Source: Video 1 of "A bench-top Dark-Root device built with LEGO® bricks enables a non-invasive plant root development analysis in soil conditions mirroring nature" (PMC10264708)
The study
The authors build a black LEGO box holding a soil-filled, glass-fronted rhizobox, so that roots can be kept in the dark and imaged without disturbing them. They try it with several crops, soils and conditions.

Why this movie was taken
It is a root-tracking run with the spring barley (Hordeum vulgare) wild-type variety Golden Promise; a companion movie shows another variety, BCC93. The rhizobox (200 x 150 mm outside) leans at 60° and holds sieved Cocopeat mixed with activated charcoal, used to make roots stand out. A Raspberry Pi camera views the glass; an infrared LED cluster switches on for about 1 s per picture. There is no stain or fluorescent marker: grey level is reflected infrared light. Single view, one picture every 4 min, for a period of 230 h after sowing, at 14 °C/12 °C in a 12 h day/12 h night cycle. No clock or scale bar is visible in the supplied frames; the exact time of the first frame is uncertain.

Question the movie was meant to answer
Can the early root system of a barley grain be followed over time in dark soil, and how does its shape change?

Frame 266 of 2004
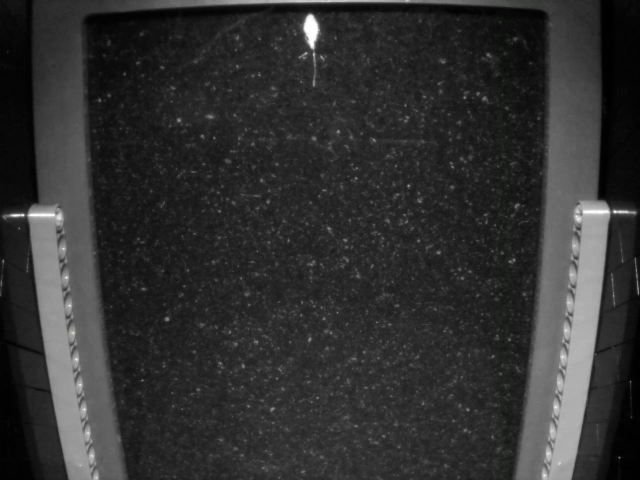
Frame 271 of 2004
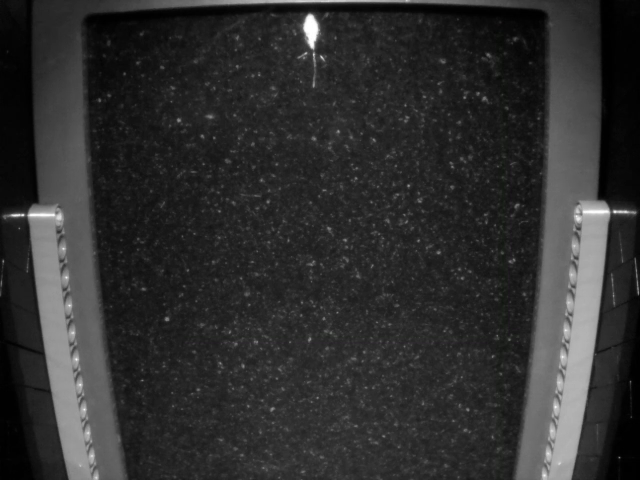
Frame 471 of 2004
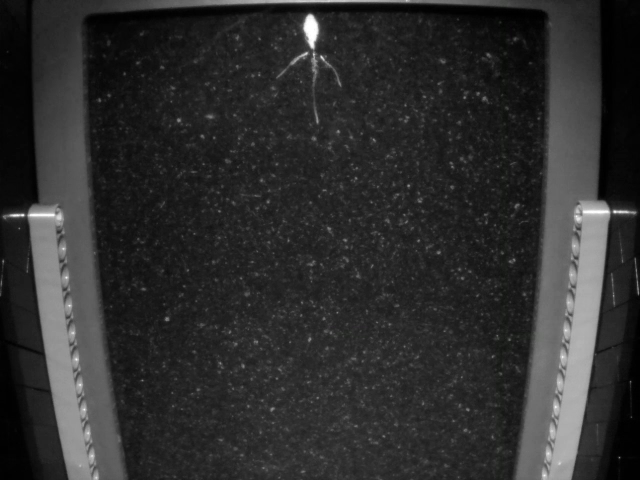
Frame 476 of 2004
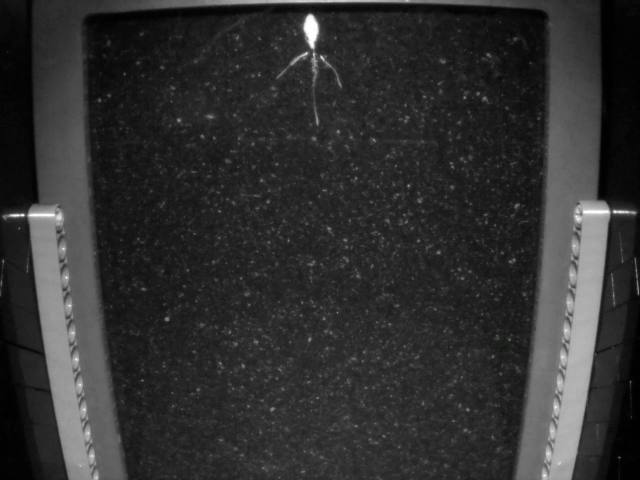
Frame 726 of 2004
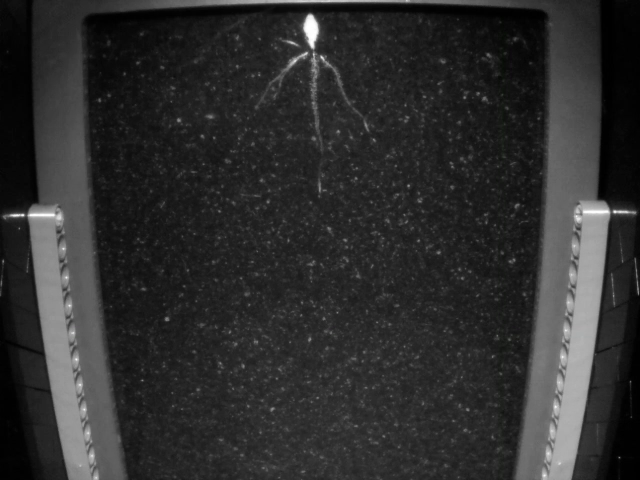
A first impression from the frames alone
All three roots speed up together just as the daily stray light returns. Seen: the primary's pace is nearly constant through the first lit spell and the following dark spell, then rises by roughly half between about frames 476 and 525. Both flanking roots speed up too. The second daily streak starts between frames 471 and 476, so the shared step falls at or just after a light onset. The notes offered reserve supply or larger growth zones and did not connect the step to the lit phase. Established: root elongation is temperature sensitive, and the regime changes from 12 to 14 °C. Inference: the warm phase, or light on the shoot or leaking to the roots, may set off a lasting faster state. Against a simple temperature effect, the first lit spell gave no such step and the pace stays fairly high after the light goes off near frame 624. A phase-gated developmental transition is therefore as plausible as direct warming.

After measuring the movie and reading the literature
Barley roots grow faster in each bright phase
In two filmed barley seedlings, one per variety, roots in soil sped up around the start of the chamber's daily bright phase and slowed around its end; the cause is untested, and the small daily warming is the simplest candidate.

What cannot be decided comes first: warmth, shoot light and any internal clock share one schedule in both movies, so the cause is inferred.

The event the first reader saw is real in 3 of 3 roots. I followed the tips along their curved paths and fitted change points without giving the fit the light times. The primary breaks at frame 472, the left root at 476-480 and the right at 472, speed rising 45-75%; the streak is first seen at sampled frame 477. Drift is 0.04 px or less. Sharpness is not proven: a smooth acceleration fits as well, and over its whole track the primary's best hinge is at 457, before the light.

The longer record changes the meaning. The primary also rose in the first bright spell, from 15.5 to 19.6 px per 100 frames, then fell to about 16. It fell from about 32 to 25.5 after the second and was back near 30 in the third. So the event looks like one turn of a daily cycle on a rising trend.

With the break fixed at the transition, Golden Promise roots speed up at 4 of 4 onsets and slow at 4 of 4 ends; BCC93 roots do so at 9 of 9 and 7 of 7. These are root-events from one plant each. BCC93 is the firm case: the best daily wave starts within 8 frames of onset in 3 of 3 roots, even with a flexible age trend. Golden Promise is weaker: with that trend only the primary keeps its phase, its fifth root shows no difference (13.3 v 13.2), and its fourth was fast late in a dim phase. Its late primary fragments agree (29, 33, 25). Single events are timed only to about two hours.

Warmth is the best single explanation. In BCC93 the glass appears to mist 2-18 frames after 7 of 7 modelled bright-phase ends, as cooling would cause. In tobacco, dark roots at constant temperature grow evenly though the shoots have day and night, cooling halves growth, and light on roots slows them. Against warmth alone is size: BCC93 changes 1.6-1.7-fold for a nominal 2 C, and no temperature log exists.

The paper reports no growth rates or day/night comparison in its text or the figures of this experiment. Environment-following roots and daily rhythms are known. What remains new is a barley example in dark soil, in two plants.

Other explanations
1. Lasting phase-gated switch (first reader). For: in the GP primary one hinge at 457 fits better than trend + daily wave (rms 0.77 v 0.87 px), and dim speed stays higher afterwards. Against: slowing at 4/4 GP and 7/7 BCC93 ends; BCC93 repeats the cycle; the wave halves GP primary rms relative to the quadratic (1.74 to 0.87). Free-run and shifted-cycle tests missing. About 8%.

2. Age-driven acceleration only. For: fits GP 266-620 as well as a kink, and with a cubic trend explains three of four GP roots without a preferred phase. Against: cannot give repeated slowing in BCC93 (right root rms 3.43 to 0.91 with the wave). About 3% for BCC93, about 15% for GP.

3. Light on the shoot (carbon or signals). Coincides with warming; untested. For: large BCC93 amplitude. Against: modulation is present at the first fitted onset in BCC93 and the first lit GP spell, when growth is probably seed-fed (inference). About 18% as main cause.

4. Stray light on roots. Against: root illumination slowed tobacco roots, the opposite sign. About 4%.

5. Circadian clock. Untested, no free-run. Arabidopsis shows a morning burst, low daytime growth and night recovery (PMC9664226), a different shape. About 10%.

6. Tracking or optical artefact. Against: drift 0.04 px or less in the main movie, three thresholds, opposite slope changes at on and off. In BCC93, frame blocks shift by a few px and were registered, and condensation flashes were rejected. About 3%.

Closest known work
Nearest: PMC3573902 (opened), tobacco leaf and root tracking. Dark roots at constant temperature grew nearly evenly while shoots had 12 h light; cooling to 10 C halved growth; lighting the roots made a daily rhythm with slowing after light-on. Its introduction says maize and tobacco roots adjust within minutes to temperature or shoot-light changes, and that rhythms have been reported in Arabidopsis and rice. Same: root speed follows environment. Differs: species, no small daily temperature cycle, opposite sign in lit roots.
PMC9664226 (opened passages): review of Arabidopsis daily root growth under clock and starch control. Same: daily rhythm. Differs: shape.
PMC12695828 (opened one passage): barley root growth slow at 15 C, faster when warmer. Same: barley, temperature. Differs: constant temperatures, no daily cycle.
PMC10264708 (source, opened): no daily growth analysis.
PMC2852670 was not in the open collection.
Left as new: only the barley-in-dark-soil example and its size in two plants.

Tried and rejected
Drift as a thermometer: 0.02-0.04 px shifts switch with the streak, so uninformative. First BCC93 speed plot was broken by condensation flashes; fixed by rejecting positions ahead of later ones. BCC93 left root 1500-1720 excluded from wave fits, though the fixed-breakpoint counts still include it. GP left root is hidden after about 620; GP right root stalls near 555 and 620. Late GP primary shows only in fragments; I first left it out, then measured it. BCC93 times come from brightness, with onset 301 + 355.6 per cycle and the 148-frame lit length borrowed from the main movie. No mm scale used. My earlier draft counted 7 onsets and 6 ends in BCC93; the correct counts are 9 and 7.

